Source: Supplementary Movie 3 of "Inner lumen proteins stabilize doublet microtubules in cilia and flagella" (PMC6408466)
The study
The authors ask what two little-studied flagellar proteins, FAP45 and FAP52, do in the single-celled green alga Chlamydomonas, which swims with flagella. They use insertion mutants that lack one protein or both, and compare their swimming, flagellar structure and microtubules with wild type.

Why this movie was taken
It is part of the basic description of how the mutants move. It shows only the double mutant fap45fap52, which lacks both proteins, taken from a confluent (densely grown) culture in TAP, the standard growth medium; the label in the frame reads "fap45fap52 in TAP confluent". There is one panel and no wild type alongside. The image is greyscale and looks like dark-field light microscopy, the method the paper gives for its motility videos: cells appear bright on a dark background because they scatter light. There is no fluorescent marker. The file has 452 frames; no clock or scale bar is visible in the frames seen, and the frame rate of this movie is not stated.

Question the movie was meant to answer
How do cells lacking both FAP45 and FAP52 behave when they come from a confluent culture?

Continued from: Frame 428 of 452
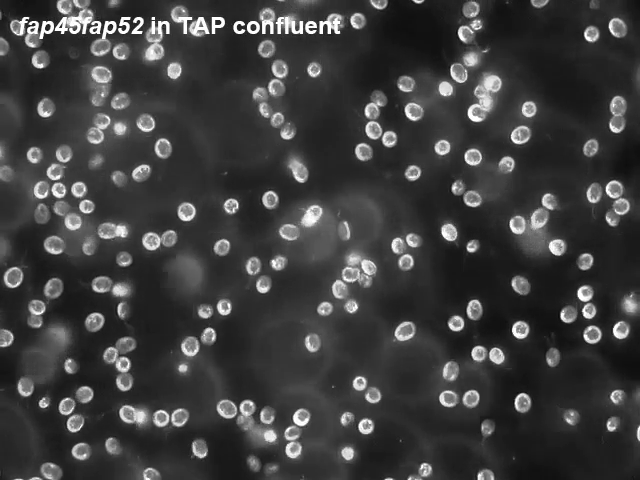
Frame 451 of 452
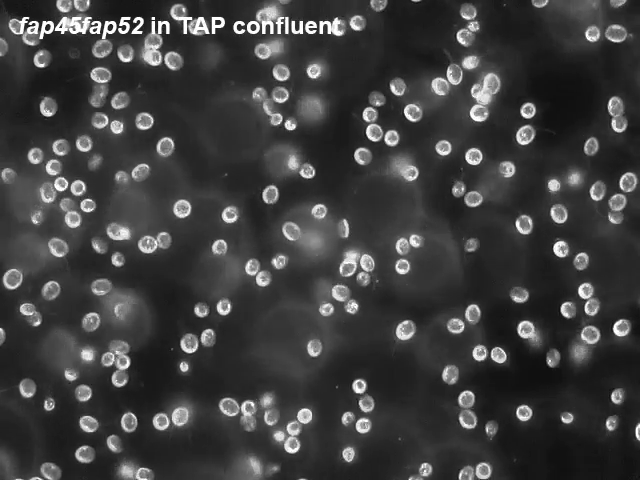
The movie ends with the mixed state intact: flagella lacking FAP45 and FAP52 still drive steady runs, while most cells stay put. One cell separates from the image of a central resident and swims about five cell lengths to another. A second, initially hazy, bends its course, passes through a loose trio without carrying any cell off, and blurs after six to seven cell lengths. A sharp oval elsewhere dissolves into a wide ring, leaving mainly through depth.

Rest is again temporary for one cell. The arrival that had sat in a column for about 40 frames slides about a cell length over its thin neighbour and spreads into a ring, leaving mainly through depth as a swimmer would.

Residents remain active too. In a touching pair, one cell swings a quarter turn around its barely shifting partner within about ten frames, probably pivoting on a loose adhesion under weak beating. A lone oval tips end-on, then reopens facing another way; the tipping precedes a nearby swimmer, so its own flagella may have begun it.

The double mutant from confluent culture therefore keeps motility, but without wild type, crowding stress and mutation cannot be separated as causes of immobility.

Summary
Chlamydomonas swims when dyneins slide the doublet microtubules in its two flagella. Cryo-EM places FAP45 and FAP52 inside the doublets' B-tubules, and losing either is reported to destabilise that tubule (PMC6994238). In this movie, cells lacking both proteins form a mixed population throughout; times are frame numbers because no frame rate is given. By frame 30 a minority swims on differing headings, which rules against bulk flow. Swimmers sustain steady runs of six to nine cell lengths (frames 62–87 and 325–405), and many travel in depth, their halos tightening or spreading as they cross the focal layer. Others arc, veer or slow. Cells in the focal layer make little headway, most moving well under a cell length in 25 frames, but they are not inert: they creep, turn or pivot around partners. Some residents have visible flagella yet stay put (frames 107 and 157). A few cells pass from swimming to rest and back. Swimmers and residents still coexist at frame 451.

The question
The movie answers this partly. It clearly shows that losing both proteins does not abolish motility in cells from a confluent culture: some swim steadily (frames 87, 266, 352 and 405), while most creep, turn or stay in the focal layer, perhaps near the glass (frames 30, 61 and 451). Rest is sometimes reversible. One cell swims in, sits about 40 frames beside a neighbour and leaves (frames 87–157); another pauses with its flagella showing and moves off (frames 200–244); a third joins a column and later leaves focus (frames 386–451). The movie cannot show whether swimming is slower than normal, because it has no wild type, dilute culture, frame rate or scale. In the paper's companion movies, which differ in magnification, the same mutant in ordinary TAP leaves fewer cells in place, and in Ficoll-thickened TAP nearly all its cells stay put while more wild-type cells move. Culture conditions therefore probably contribute, but crowding, nutrient stress, viscosity, adhesion and the mutations all remain possible causes of immobility here. Doublet integrity is not resolved.

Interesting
Some residents hold assembled flagella without progressing (frames 107, 157 and 244). Their flagella could be adhered, quiescent or beating weakly, and the slow creeping could include gliding, in which dynein-1b on intraflagellar transport trains pulls a cell along glass without beating (PMC3679542). I am confident of the separation between assembly and progress, not of its cause. High-speed imaging beside wild type on non-adhesive glass, followed by electron microscopy of the doublets, would test it.

Residents sometimes turn or jump when swimmers pass (frames 87, 286, 405 and 428), though many passages have no effect. Flagellar contact or wakes could trigger this. The jump during overlap by frame 286 makes contact plausible, but coincidence is possible in the others. Three-dimensional tracking could compare turning rates with and without nearby swimmers, and adding paralysed cells would separate passive wakes from active responses.

Thin, bright bodies persist, and they can be the edge view of dim ovals: one turned edge-on as a swimmer passed (frame 87), opened (frame 222), narrowed (frame 244) and dimmed again (frames 266 and 352). They may be shed walls, or flattened and dying cells; at least one other has a granular interior (frame 405). I am fairly sure some rock in place, but unsure what they are. Viability dye, chlorophyll fluorescence and wall staining across growth stages would tell.

